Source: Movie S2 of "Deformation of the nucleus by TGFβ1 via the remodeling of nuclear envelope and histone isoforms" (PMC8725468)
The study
The authors treat cultured human Huh7 hepatocellular carcinoma cells with the growth factor TGFβ1, which can induce epithelial-to-mesenchymal transition, and study the cell nucleus, including its envelope, lamina and histones.

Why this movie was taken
It is the treated half of a basic live-imaging comparison; Movie S1 shows mock-treated cells. Cells express mCherry-tagged histone H2B from a transfected plasmid, which labels chromatin and so marks the nucleus; it is shown here in white on black. The other parts of the cell are not labelled. There is a single panel with several cells in view, filmed by confocal microscopy at 37 °C and 5% CO2. TGFβ1 was used at 10 ng/mL, and recording started after 24 h of treatment, so clock zero is not the moment of TGFβ1 addition. The printed clock runs from 0 to 23 h over 139 frames, about 10 min apart. Scale bar 10 µm.

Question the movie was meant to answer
What do the nuclei of TGFβ1-treated cells look like over time, and does their shape stay the same or change?

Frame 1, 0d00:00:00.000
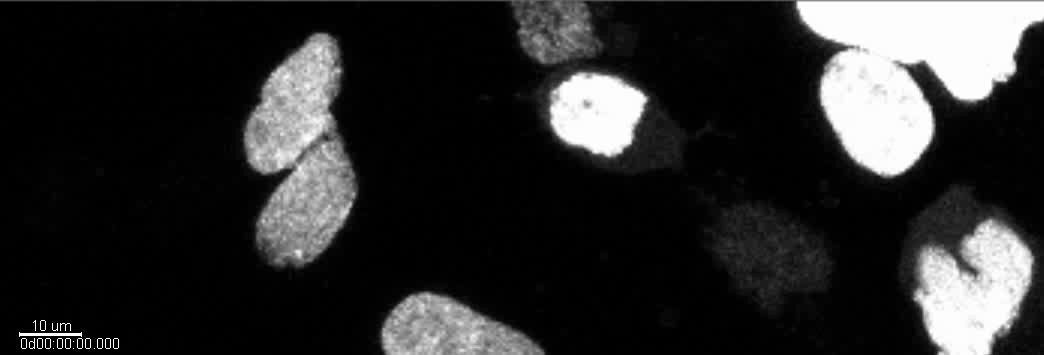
These Huh7 cells have had 24 h of TGFβ1, long enough for receptor kinases and SMAD2/3 to have changed transcription and, in many epithelial cells, to have begun remodelling actin and adhesion toward a mesenchymal state. The nucleus takes its shape from a force balance: the lamina and packed chromatin resist deformation, while actomyosin, microtubules and neighbouring cells push and pull on the envelope, partly through LINC complexes. H2B-mCherry sits in nucleosomes, so it outlines the chromatin; lamina and cytoskeleton are unseen. The experiment asks whether treated nuclei hold their shape or keep deforming.

At clock zero the nuclei already differ. One is a smooth oval, as expected of an evenly supported envelope, while a nearby nucleus is cleft by a deep notch, and another has an angular, flattened side. Two elongated nuclei lie pressed together, perhaps daughters of a recent division or one binucleate cell. The chromatin that can be resolved is finely grained, and no clear mitotic figure is visible, so these look like interphase nuclei. Expression varies widely, as expected from transient transfection; faint signal around the brightest nuclei is probably unincorporated H2B in the cytoplasm, and saturation hides their internal texture. Whether TGFβ1 caused the irregular shapes cannot be judged without the mock movie.

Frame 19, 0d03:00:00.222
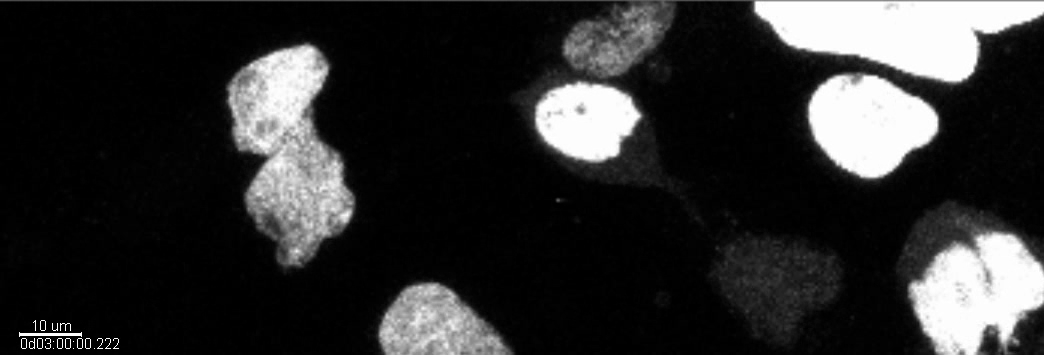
Forces on the nuclei are outpacing the stiffness of lamina and chromatin, so shape is being remade within tens of minutes during interphase; no nucleus condenses its chromatin for mitosis. The once-smooth oval nucleus tapers at one end by about 1–1.5 h, broadens, then pushes out a side lobe behind a small notch by 2.5 h; by 3 h the notch has softened, leaving a pear shape. Its earlier smoothness was therefore a passing state rather than proof of a stiff envelope. Its very bright neighbour at the field edge bulges into short finger-like lobes by 0:30–0:50 and is smooth again soon after 1:00. The lower of the paired nuclei stays fairly rounded until about 2 h, then quickly becomes knobbly with several bulges, while its partner grows shorter and more angular.

Shifting actomyosin or microtubule forces on a compliant lamina would probably do this, though rotation through the confocal plane could contribute. The cleft nucleus keeps its notch, suggesting a sustained constraint or a fixed fold. The compact bright nucleus changes little while its cell is active: a thin process toward the dim neighbour, already present at 0:00, persists, and a shorter branched one fades by about 1:10, so cell and nuclear shape need not change together.

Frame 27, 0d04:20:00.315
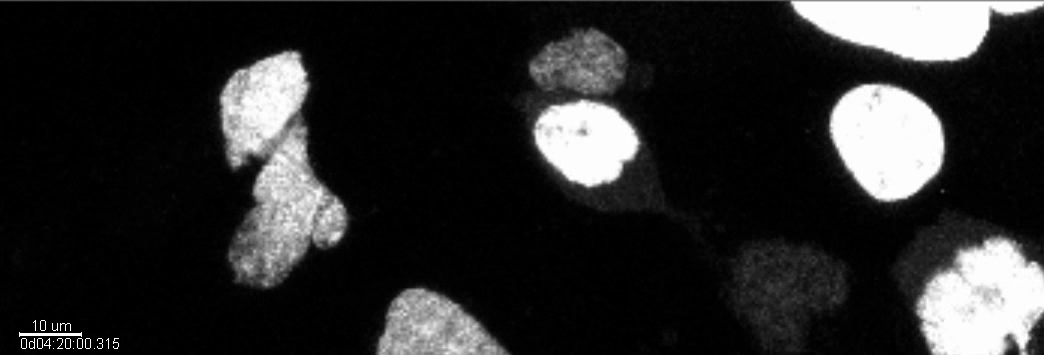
Nuclear deformation here is partly reversible. The pear-shaped nucleus takes back its side lobe, mostly between 3:00 and 3:30, and is a nearly smooth oval from about 3:50. Such quick rounding suggests that a local force relaxed and the lamina and chromatin recoiled elastically, although rotation could hide a lobe.

The lower paired nucleus goes the other way: it lengthens, tapers where it lies against its partner, and by 4:10–4:20 one side bulge has become a rounded knob set off by a narrow cleft. H2B fills the knob, so chromatin has moved into it. This probably reflects squeezing through a locally weak lamina, or a constricting cytoskeletal band; whether the knob is still joined out of plane is unclear.

The cleft nucleus trades its deep notch for a scalloped, multilobed edge, which weakens my earlier idea of a fixed fold. The compact nucleus keeps its small indentation. Neighbours therefore diverge in the same medium, pointing to local forces or cell-specific stiffness.

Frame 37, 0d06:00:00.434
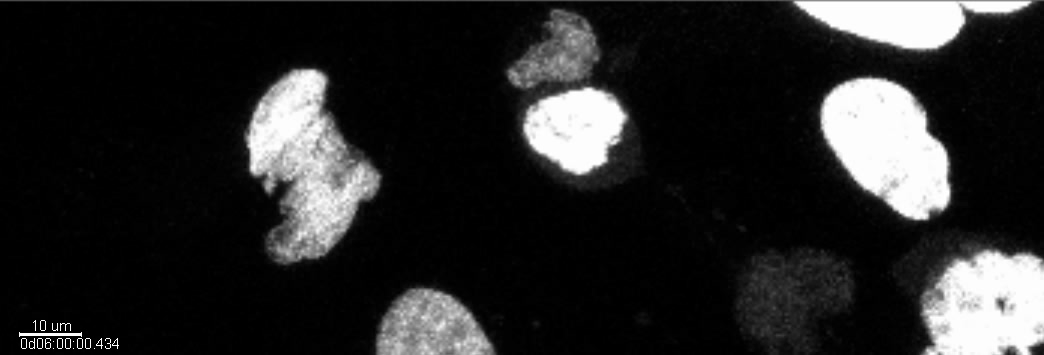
Nuclear deformation is repeating rather than settling: the nucleus that had rounded up elongates from about 4:50, notches on one flank by 5:30, and ends with a lobe toward its scalloped neighbour. Its elastic recovery was therefore only a pause, and force has probably returned, or the nucleus has turned to show another face.

In the pair, the cleft around the knob fills with chromatin by 4:50, so the knob was still joined to its nucleus; it then juts outward again. The gap between the two nuclei closes in the same half hour, and they overlap or press tightly together. H2B alone cannot show whether their envelopes have fused. The upper nucleus pushes out a cap-like bulge by 5:10–5:30, mostly reabsorbed by 6:00, while a ragged tag persists at its other end.

The dim nucleus beside the compact one folds from an oval into a bent shape with a narrow arm. The compact cell's cytoplasm draws in toward its nucleus and its process thins to a faint beaded line that still reaches toward its neighbour, yet its nucleus stays compact, again separating cell from nuclear shape.

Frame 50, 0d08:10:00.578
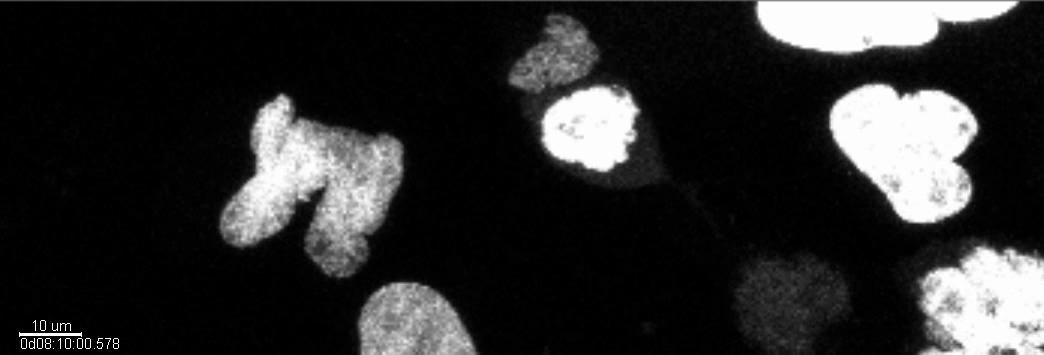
Forces on the envelope are now carving lobes at several sites of one nucleus. The nucleus beside the scalloped one rounds out its single lobe by 6:40, a second cleft divides that side by 7:30, and both deepen into a three-lobed outline by 8:10. Clefts narrowing between smooth, chromatin-filled bulges suggest local bands or bundles of cytoskeleton indenting a compliant lamina, though none is labelled.

The paired nuclei draw out into finger-like arms. The knob sharpens by 7:00, lines up with the lower arm by 7:30, then merges into a broad flank, so chromatin follows the moving envelope. The pair keeps distinct H2B brightness with a bright band where they meet, favouring overlap over fusion, although H2B exchanges too slowly to prove it.

The compact cell's cytoplasm tapers out again and thickens the base of its process, while its nucleus hardly changes. The dim nucleus near the scalloped one fills in part of its indentation, and the visible part of the oval nucleus at the lower edge stays smooth: deformability still varies between cells.

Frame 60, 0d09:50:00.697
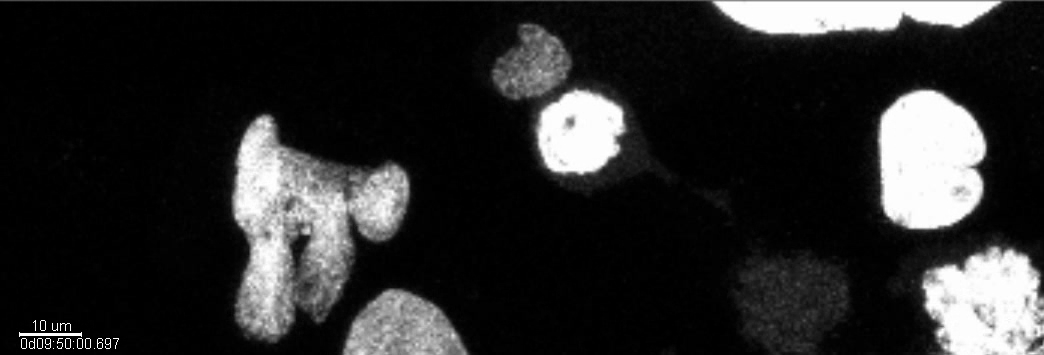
Constriction and relaxation run side by side here. In the nuclear pair, the broad flank that had absorbed the earlier knob is carved out again: a notch separates it from the neighbouring arm by 8:30, a narrow neck forms around 9:20, and by 9:50 it is a rounded lobe. The neck has dimmer H2B, so it holds less chromatin or is thinner, but it still appears joined; whether the lobe will pinch off is open. The opposite arm branches briefly at 8:40, then swings parallel to its neighbour by 9:20 and develops a waist. Local cytoskeletal squeezing with chromatin flowing into the lobes would explain this, though overlap of the two nuclei complicates it.

The three-lobed nucleus loses its upper cleft by about 9:00, leaving one side slit in a broad oval, so its clefts are released independently. The compact nucleus rounds up with a small persistent indentation; its dark hole is probably a nucleolus. The dim nucleus beside it opens a deep notch, which has partly closed by 9:50.

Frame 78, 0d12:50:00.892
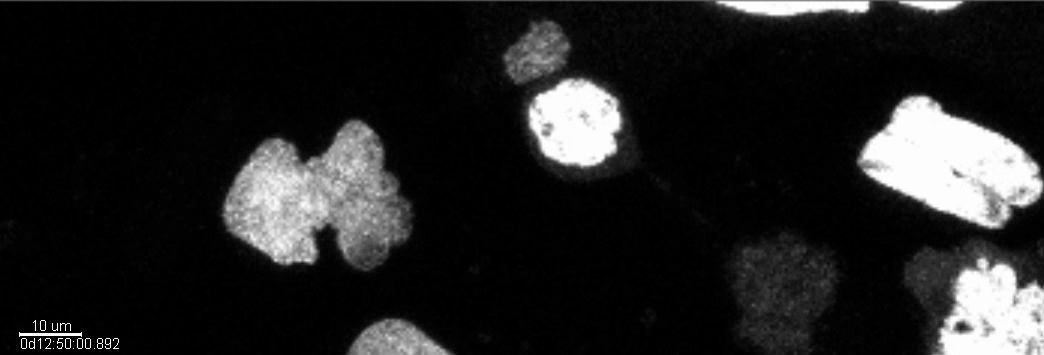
The paired nuclei are now releasing their constrictions, and their chromatin gathers back into two broad bodies in this section. The necked lobe does not pinch off: it swings against the neighbouring arm by 10:50, and by 11:50 the two form one continuous oval. The long arm stays extended until about 11:20, then shortens sharply and is drawn into its nucleus by 12:20. Small chromatin-filled blebs between the bodies disappear as the gap closes. Relaxing cytoskeletal tension, with elastic recoil of lamina and chromatin, would explain this, but relief is brief, since fresh bulges scallop one flank by 12:50. The brighter body dims by about 10% between 11:50 and 12:50 while its partner gains nothing, which fits spreading or unstacking better than mixing. The dimmer body is itself uneven, its lower part about a fifth fainter than its upper part, so which lobes belong to which nucleus is uncertain and fusion remains unresolved.

The slit nucleus appears to rotate in plane, its slit turning with it from 10:20 to 11:20, then stretches into an angular block with dark creases, probably envelope folds under axial tension or compression. The compact nucleus stays rounded, while its dim neighbour loses its notch and elongates.

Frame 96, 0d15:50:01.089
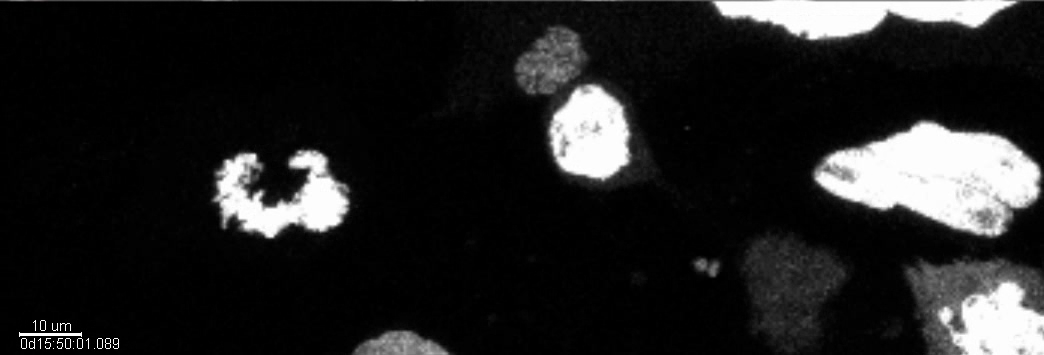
The deforming pair has entered mitosis, so the whole chromatin mass is being repackaged. From about 13:10 it resolves into a large two-armed nucleus and a small, dimmer lobed one. In section the large one covers about 420 µm², nearly as much as both members of the opening pair together, and the small one only 70–90 µm², so these two outlines are not simply the two original nuclei. The pair may have been lobes of one nucleus joined out of plane, may have fused, or may have turned and restacked; H2B cannot decide. The large nucleus deepens its cleft into a smooth-edged U while its chromatin stays dispersed.

The chromatin turns coarse by 15:40 and at 15:50 is a compact, ragged horseshoe with protruding chromosome arms, a prometaphase-like figure. Envelope breakdown is inferred from the lost smooth outline. The clear centre may hold the forming spindle, or the horseshoe may inherit the U. The small nucleus presses into the thicker side by 15:30 and has probably condensed with it, so one cell enters mitosis as a unit.

Around the scalloped nucleus the cytoplasm spreads and its faint H2B signal nearly doubles, while the compact cell's stays steady. Leakage through a ruptured envelope could do this, as could more cytoplasm in the focal plane. The slit nucleus lengthens to a tapered form with its crease along it, consistent with axial tension.

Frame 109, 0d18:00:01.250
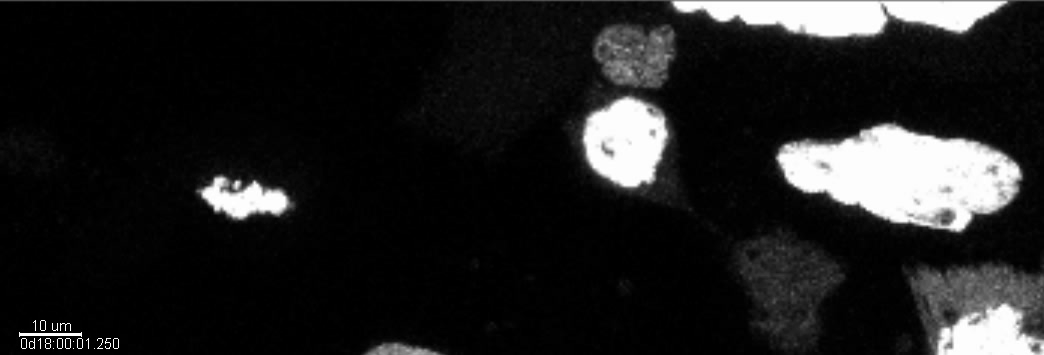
The dividing cell gathers its chromosomes onto a single metaphase-like plate but does not separate them. The horseshoe opens into a ring of chromosomes at 16:00, a common prometaphase arrangement around a spindle, then becomes a ragged band by 16:10 and a compact bar by 16:30, so congression is fast, and one plate suggests an essentially bipolar spindle, itself unlabelled. The plate then tilts but persists for about 90 min without anaphase. A small chromatin piece lies off one face at 17:00 and 17:10, and others lie off the opposite face from 17:10 to 17:40, with loose material still along the edge at 18:00. These are probably misaligned chromosomes or fragments keeping the spindle assembly checkpoint active. If the cell carries a doubled chromosome set, alignment could be harder, but neither chromosome number nor earlier binucleation has been shown.

Interphase nuclei keep reshaping. The creased nucleus loses its long crease by about 17:20 and smooths into a spindle form, so that fold was reversible. The compact nucleus rounds again, while its dim neighbour becomes notched and lobed as both shift together.

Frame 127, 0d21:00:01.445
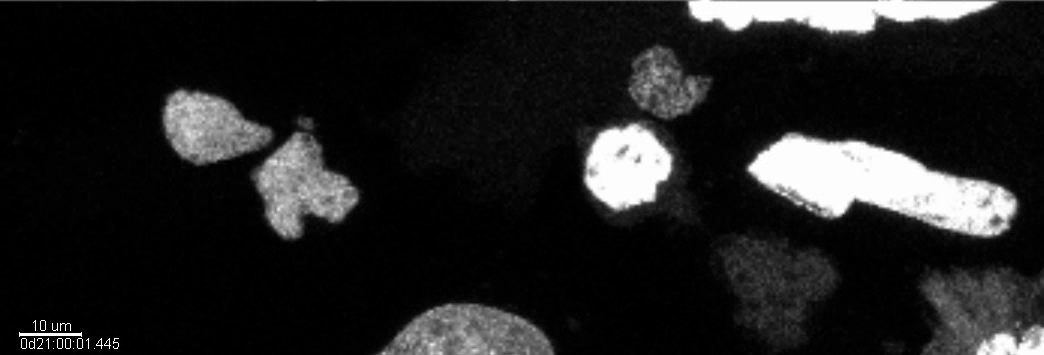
The delayed cell divides, presumably once its checkpoint is satisfied, and its daughters' nuclei are irregular almost from the start. A small chromatin piece lies off the plate again at 18:50 and is close to it at 19:00, so alignment was still being corrected. The plate holds until 19:50, about 3 h 20 min after it formed. At 20:00 only two faint signals remain, about 12 µm apart, so anaphase began within that 10-min step, with the chromatin mostly out of the focal plane. By 20:20 both sets are in focus, one curved and trailing a tail. By 21:00 both have swollen roughly threefold in section as chromatin decondenses, presumably inside re-formed envelopes importing protein. One is teardrop-shaped, the other deeply lobed. A small H2B body beside a lobe tip could be a micronucleus from a misaligned chromosome, or a bulge still linked out of plane. One cell thus yields two main nuclei.

The spindle-shaped nucleus folds again: its dark pocket flattens as a notch opens beside it by 19:00, then one end is drawn into a long arm by 21:00, as under renewed axial tension or squeezing. The compact nucleus stays rounded.

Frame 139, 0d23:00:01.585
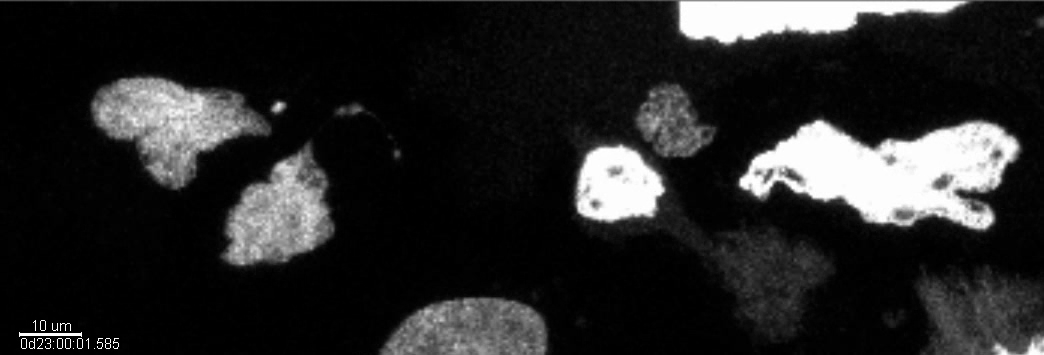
The new daughter nuclei are strongly deformed, and chromatin is being left outside their main bodies, probably because the nuclei are pulled or move against tethered material. By 21:20 the small body I called a possible micronucleus sits as a knob on the lower daughter's tip, so it was probably linked out of plane. From 21:30 a beaded H2B thread trails beyond the knob, and the tip behind it is drawn into a neck by 22:00. By 22:20 the nucleus recoils and moves off, leaving knob and thread almost in place. A very faint strand still spans the widening gap, from about 3 µm to nearly 6 µm at 23:00, so the chromatin appears stretched and thinned rather than cleanly severed. The thread's far end points away from the sister, so a simple anaphase bridge fits poorly; herniated chromatin or a trapped lagging chromosome is possible.

The upper daughter rapidly gains lobes, and by 22:10 a small, bright body emerges at its tip and then separates in this plane, probably a compact micronucleus or fragment.

The large creased nucleus folds at one end, splits into prongs at the other and bends by 23:00. The compact nucleus becomes only slightly angular, and the visible part of the lower-edge oval stays smooth: nuclei here keep reshaping, but unequally. What drives the pulling, and whether TGFβ1 is the cause, cannot be read from H2B.

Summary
A nucleus keeps its shape only while its lamina and chromatin resist the cytoskeletal forces on its envelope. In these Huh7 cells, 24–47 h into TGFβ1 treatment, many nuclei repeatedly lose that balance during interphase. The initially smooth oval nucleus lobes by 2:30, rounds by 3:50, lobes again by 6:00, becomes three-lobed by 8:10, and ends creased, bent and pronged at 23:00, its section area having roughly doubled since 3:00. The paired nuclei grow knobs and arms by 9:50, then draw most of them back by 12:20. H2B fills each bulge, so chromatin moves with the envelope. Shifting actomyosin or microtubule forces on a compliant lamina could drive this, but none is labelled. Vimentin is another candidate: in A549 cells its loss largely prevented TGFβ from distorting nuclei [PMC11647624].

The pair condenses as a single cell by 15:50, forms one plate by 16:30, holds it until 19:50, separates its chromosomes by 20:00, and shows two daughter nuclei from 20:20. These are irregular by 21:00, and by 23:00 one lies near a separate chromatin body, the other near a beaded thread. The compact nucleus and the visible part of the lower-edge oval change far less.

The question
Nuclear shape does not stay the same: most clearly followed nuclei notch, lobe, elongate and partly recover over tens of minutes to hours, while a few stay nearly smooth. The movie answers this descriptive question clearly. The initially smooth oval nucleus at 0:00, 6:00, 9:50, 18:00 and 23:00 shows it best, with the pair at 0:00, 6:00 and 9:50. Changes from about 15:40 to 20:30 belong to mitosis and should be counted separately. Rotation and overlap in a confocal section may exaggerate some changes.

The mock movie narrows the difference. One mock nucleus bends into a dumbbell by 2:30 and recovers by 6:00 (area divided by convex hull 0.98, 0.90, 0.98), so slow reversible reshaping also occurs without TGFβ1. Another mock nucleus stays a smooth oval for over 4 h (0.98–0.99). Knobs on necks, multiple lobes and chromatin threads appear only in the treated movie, where the once-oval nucleus falls to 0.81. This fits an effect of TGFβ1 but does not prove it: the mock movie lasts 6 h, each shows few cells, and some treated nuclei were already irregular at 0:00.

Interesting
First, one treated cell holds its plate for about 3 h 20 min with stray chromatin beside it, whereas the dividing mock cell goes from a smooth nucleus at 4:40 to separated chromosome sets at 5:30. The difference is clear, but it is one cell each. TGFβ makes mouse hepatocytes binucleate through failed cytokinesis [PMC5125678], so this cell could have been binucleate. That remains unsure: before mitosis the larger outline was nearly as big as the two opening nuclei together, so the pair may have fused, restacked, or been lobes of one nucleus. Membrane, lamina and tubulin labels, chromosome counts and checkpoint inhibition would test it.

Second, a beaded H2B thread and knob stay behind when a daughter nucleus recoils by 22:20, still joined by a faint lengthening strand, and a small body separates from its sister by 22:10. In another treated cell, in the lamin A movie, lamin A signal spreads through the cytoplasm and fades from it again, as if the envelope had opened. Rupture, or lagging chromosomes, could therefore place chromatin outside. The observation is clear, the mechanism uncertain. Z-stacks with lamin B1, cGAS and NLS reporters could distinguish these.

Third, neighbouring nuclei differ in deformability: the compact one stays rounded while its cell's process varies. Lamin A/C level, chromatin compaction or H2B overexpression could matter; the difference is clear, its cause a guess. Lamin and vimentin staining after live imaging, a low-expression H2B knock-in, and myosin inhibition or vimentin loss would test this.

